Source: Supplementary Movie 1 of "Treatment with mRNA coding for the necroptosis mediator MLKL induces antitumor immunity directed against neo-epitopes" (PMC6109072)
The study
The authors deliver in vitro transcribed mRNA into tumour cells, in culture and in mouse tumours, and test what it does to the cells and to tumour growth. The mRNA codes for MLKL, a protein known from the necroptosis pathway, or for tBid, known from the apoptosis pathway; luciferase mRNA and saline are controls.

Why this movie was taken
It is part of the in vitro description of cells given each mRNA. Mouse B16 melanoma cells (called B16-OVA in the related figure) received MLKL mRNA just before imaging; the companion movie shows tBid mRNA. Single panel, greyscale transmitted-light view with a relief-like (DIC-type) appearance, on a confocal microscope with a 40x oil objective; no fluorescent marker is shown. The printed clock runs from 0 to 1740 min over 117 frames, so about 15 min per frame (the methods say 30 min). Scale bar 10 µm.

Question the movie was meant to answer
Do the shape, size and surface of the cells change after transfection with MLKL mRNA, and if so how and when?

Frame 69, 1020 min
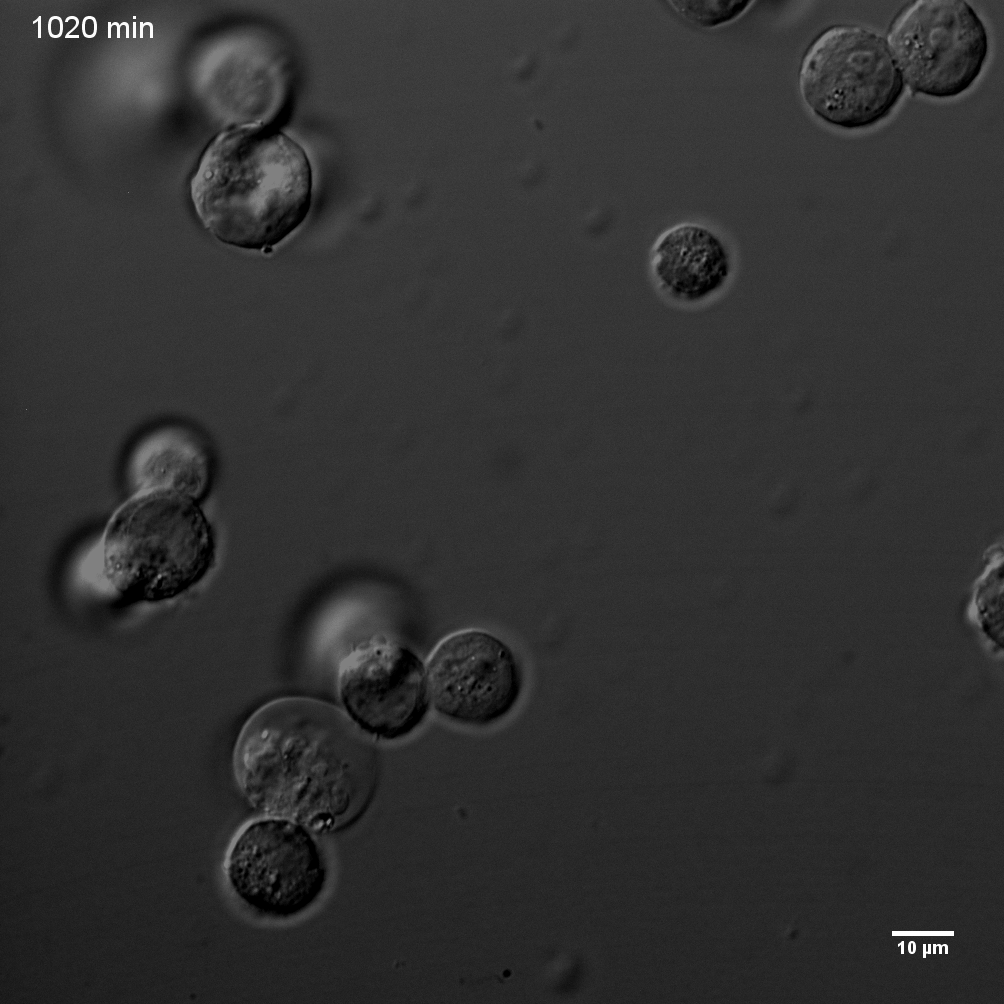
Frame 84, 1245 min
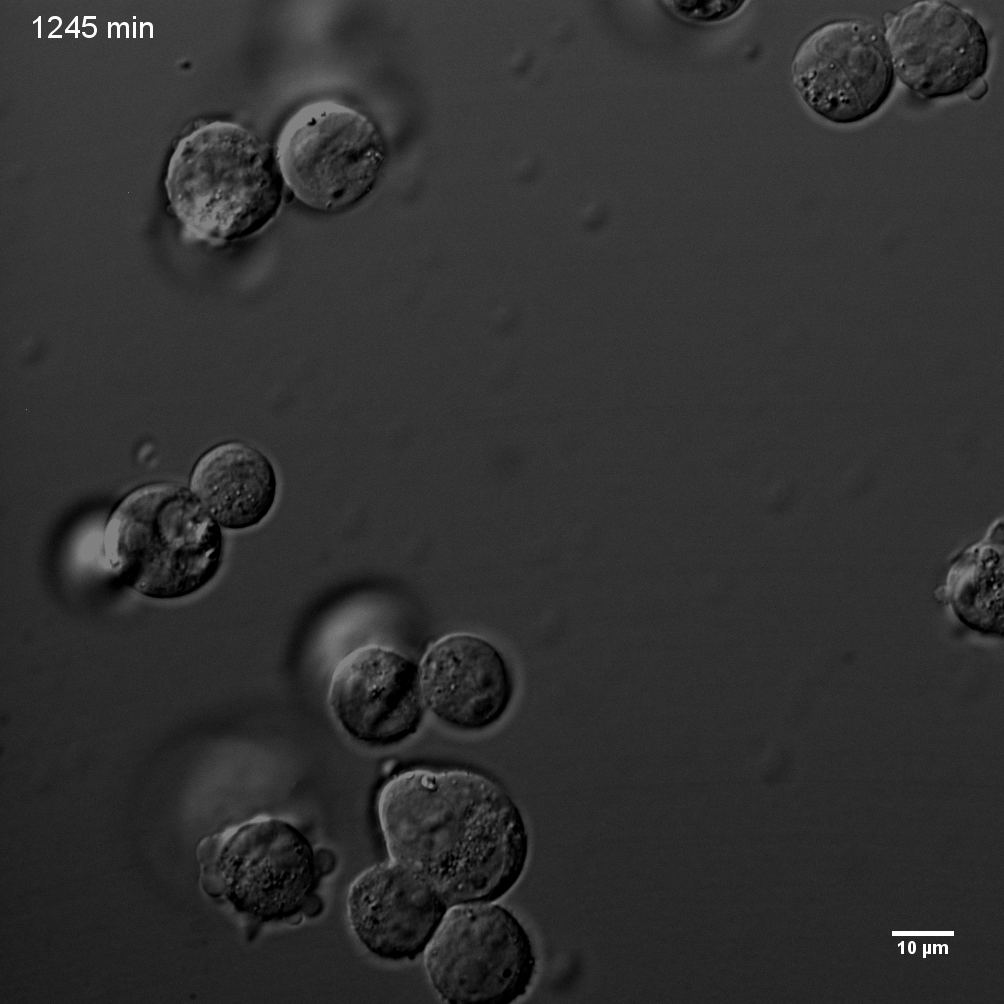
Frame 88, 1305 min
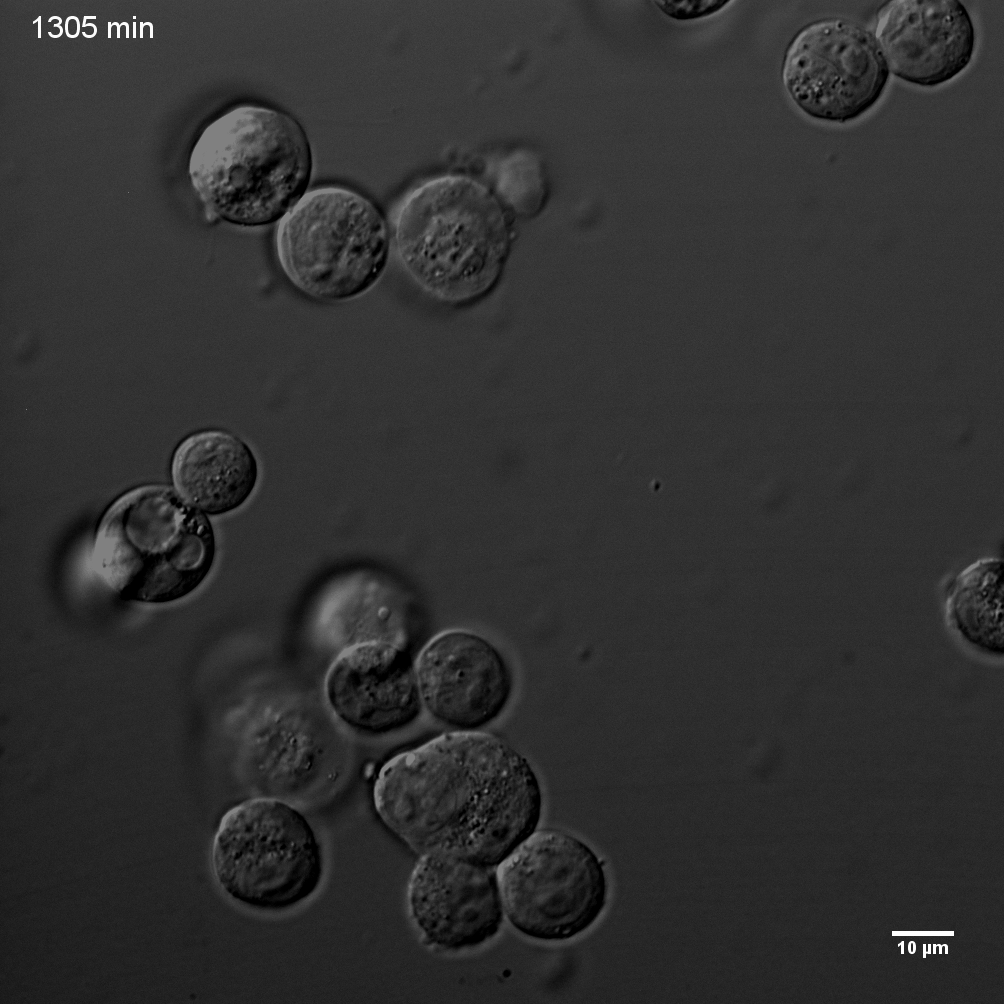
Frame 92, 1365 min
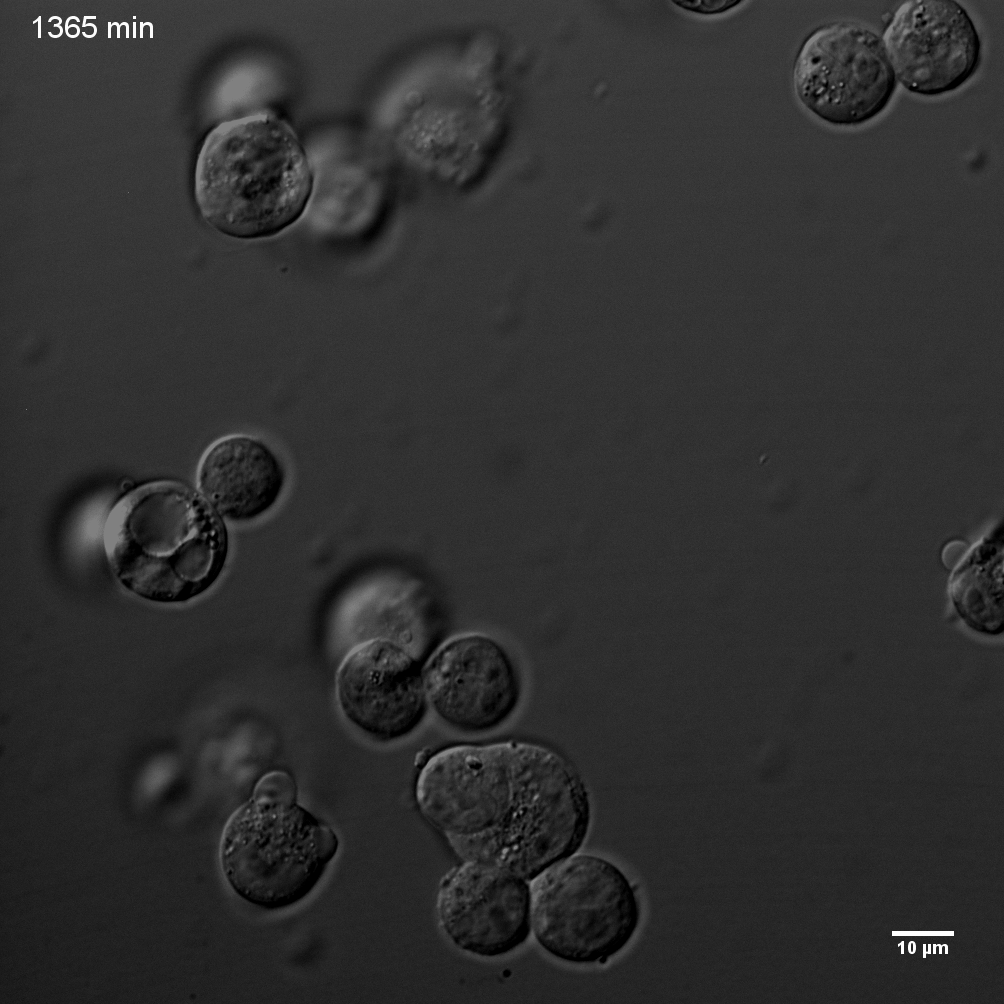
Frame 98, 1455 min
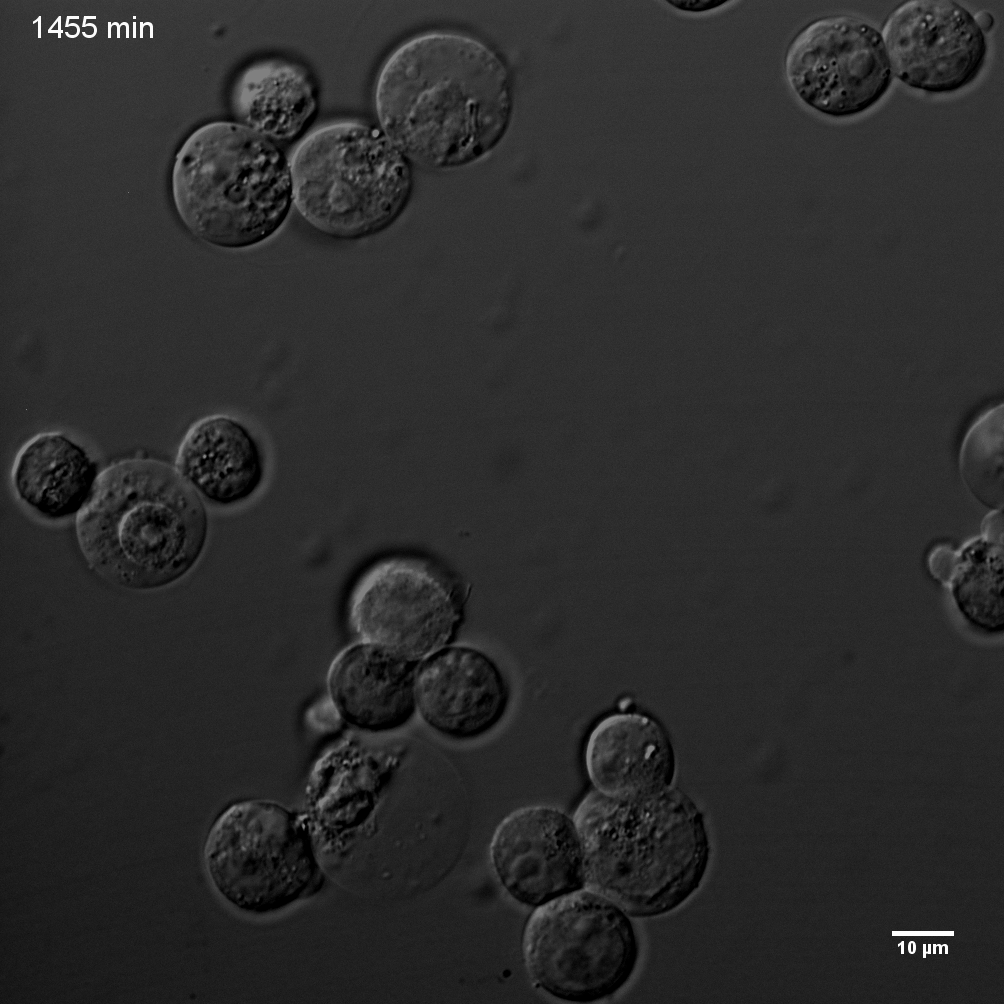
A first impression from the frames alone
Internal compartments enlarge, vanish together, and the cell pales one frame later. Seen: small round compartments cluster at the cell edge by 1080-1095 min. The main one grows to about 11 µm by 1365-1410 min and none is left by 1425 min. The cell is pale by 1440 min and coarsely granular by 1485 min. Known: MLKL is best known for permeabilising the plasma membrane, and has also been linked to endosomal traffic. Inference: endolysosomal or macropinocytic vacuolation may be a step before membrane failure, perhaps driven by MLKL on internal membranes or by stress from the transfection material. It is one cell, with no marker.

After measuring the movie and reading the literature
Giant vacuole vanishes as one cell goes pale
In one mouse melanoma cell given MLKL mRNA, clear bubbles inside the cell grew for about five hours, the largest to about 11 micrometres, and within a single 15-minute interval they were gone and the cell's edge had lost contrast; the cell then swelled as a pale ghost, and neither the cause nor the order of events within that interval is known.

One B16 cell in the left group, which had rounded up by about frame 60, forms clear, sharply bounded compartments at one edge from frames 72-77. Over about five hours they grow. The main one is about 5-6 um at frame 77 by eye and 11.1 um at frame 95 by fit, with a second of about 6-7 um beside it. At frame 96 none is visible, and a central nucleus comes into view over frames 96-98. The first reader's growth and joint disappearance are right.

The timing needs correction. Outline contrast was 1.5-1.7 before and already 0.95 at frame 96, while an intact neighbour stayed at 1.4. Interior texture fell more slowly and was lower still at 97, so the full ghost look does come one frame later, but its onset falls in the same 15-min interval as vacuole loss. Their order is unresolved.

The cell also measured 18.0 um at frame 96, between 20.2 and 20.4 um. This is one frame and one focal section, and the implied volume loss exceeds the two vacuoles by roughly 40%. It hints at outward discharge or collapse at lysis but does not show it.

The count limits the claim: 1 cell. Another vacuolated cell had not paled by the end, and the top-right cell faded to a ghost with no giant vacuole in the sampled frames. Other pale cells have unreadable histories. So vacuolation is not shown to be a general step before membrane failure.

The best explanation is endolysosomal or macropinocytic vacuolation in a stressed cell that collapses around lysis. Identity, cause and any role of MLKL are untested. MLKL polymers are reported to fuse lysosomes and permeabilise them before the plasma membrane breaks (PMC10782024), but another study found negligible active MLKL on lysosomes (PMC7305196). Lipofection, loss of adhesion, or methuosis-like swelling could give similar vacuoles, and B16 cells vacuolate before lysis under an unrelated drug (PMC4755540). No mock, luciferase or tBid movie is available.

The source paper reports rounding, swelling and permeabilisation; keyword searches of its text, supplement and reviews, and Fig. 1, gave no mention of vacuoles. I score this as a real event in one cell, a new instance of a known kind, cause undetermined. A deciding test is mock and luciferase cells at 1-min intervals with preloaded fluid dextran, LAMP1 and a membrane-impermeant nuclear dye.

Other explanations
Rivals 1-3 are alternative causes inside the broad vacuolation reading; 4-6 compete with it.
1. MLKL on lysosomes drives fusion and permeabilisation before membrane rupture (PMC10782024). For: merge, grow, fail, lyse. Against: no time separation here; negligible active MLKL on lysosomes in PMC7305196. About 15-20%.
2. Lipofection, RNA sensing, or stress/loss of adhesion, unrelated to MLKL: RNAiMAX was used, the cell rounds up from about frame 60. Untested, no mock movie. About 45%.
3. Methuosis-like death: coalescing vacuoles then rupture fits the morphology; needs a fluid marker. Overlaps 1 and 2.
4. Engulfed or overlying cell: the bright neighbour is a separate body, in focus at frame 97, and compartments enlarge from small ones at the other edge. About 4%.
5. Nuclear lobes: a nucleus-like oval is seen beside the compartments at 73 and 76 and a nucleus persists after. About 3%.
6. Focus change: the neighbour keeps its edge contrast through 95-97, and neither vacuoles nor edge contrast return. About 5% for the event, perhaps 25% for the one-frame shrinkage.

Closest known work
Nearest: PMC10782024 (opened, passages): MLKL polymers on lysosomes cause clustering and fusion into larger vesicles that reach maximal size and then permeabilise before plasma membrane rupture, in HT-29 and HeLa cells under TNF/Smac-mimetic/zVAD. Same: merge, grow, fail, lyse. Left as new: only that one B16 cell given MLKL mRNA shows an unlabelled 11 um vacuole lost together with edge contrast; cause not shown.
PMC4329815 (opened): methuosis, vacuoles coalesce and the cell ruptures; same morphology, other trigger.
PMC4755540 (opened): B16F1 vacuolation and lytic death within 60 min of LTX-401; other trigger, EM.
PMC11542918 (opened): giant unilocular vacuole by coalescence in detached, actin-disrupted epithelial cells; protective.
PMC6023832 (opened): endocytic vacuoles rupture inside or exocytose, acinar cells.
PMC7305196 (opened): negligible pMLKL on LAMP2 lysosomes in HT-29.
PMC8816944, PMC7486371 (opened): MLKL and endosomal traffic. PMC10205182 (opened): MLKL disturbs endosomal traffic in yeast. PMC12537989 (opened): fused-lysosome vacuolation death not blocked by necroptosis inhibitors. PMC9709077 (opened): no match for vacuoles.

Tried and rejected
First ellipse fit gave no output, replaced by trimmed circle fits and a 40-start jitter test. Interior texture gave a slower decline than outline contrast (reported above); it mixes pallor with vacuole walls, so outline contrast with a neighbour control was preferred. Looked for the same sequence in top, bottom and right-edge groups: not found. Volume bookkeeping does not match the vacuoles (1245 versus about 875 um3), so no claim of exact discharge is made. Rejected as main explanations: nuclear lobe, engulfed cell, focus shift, repeated frames.

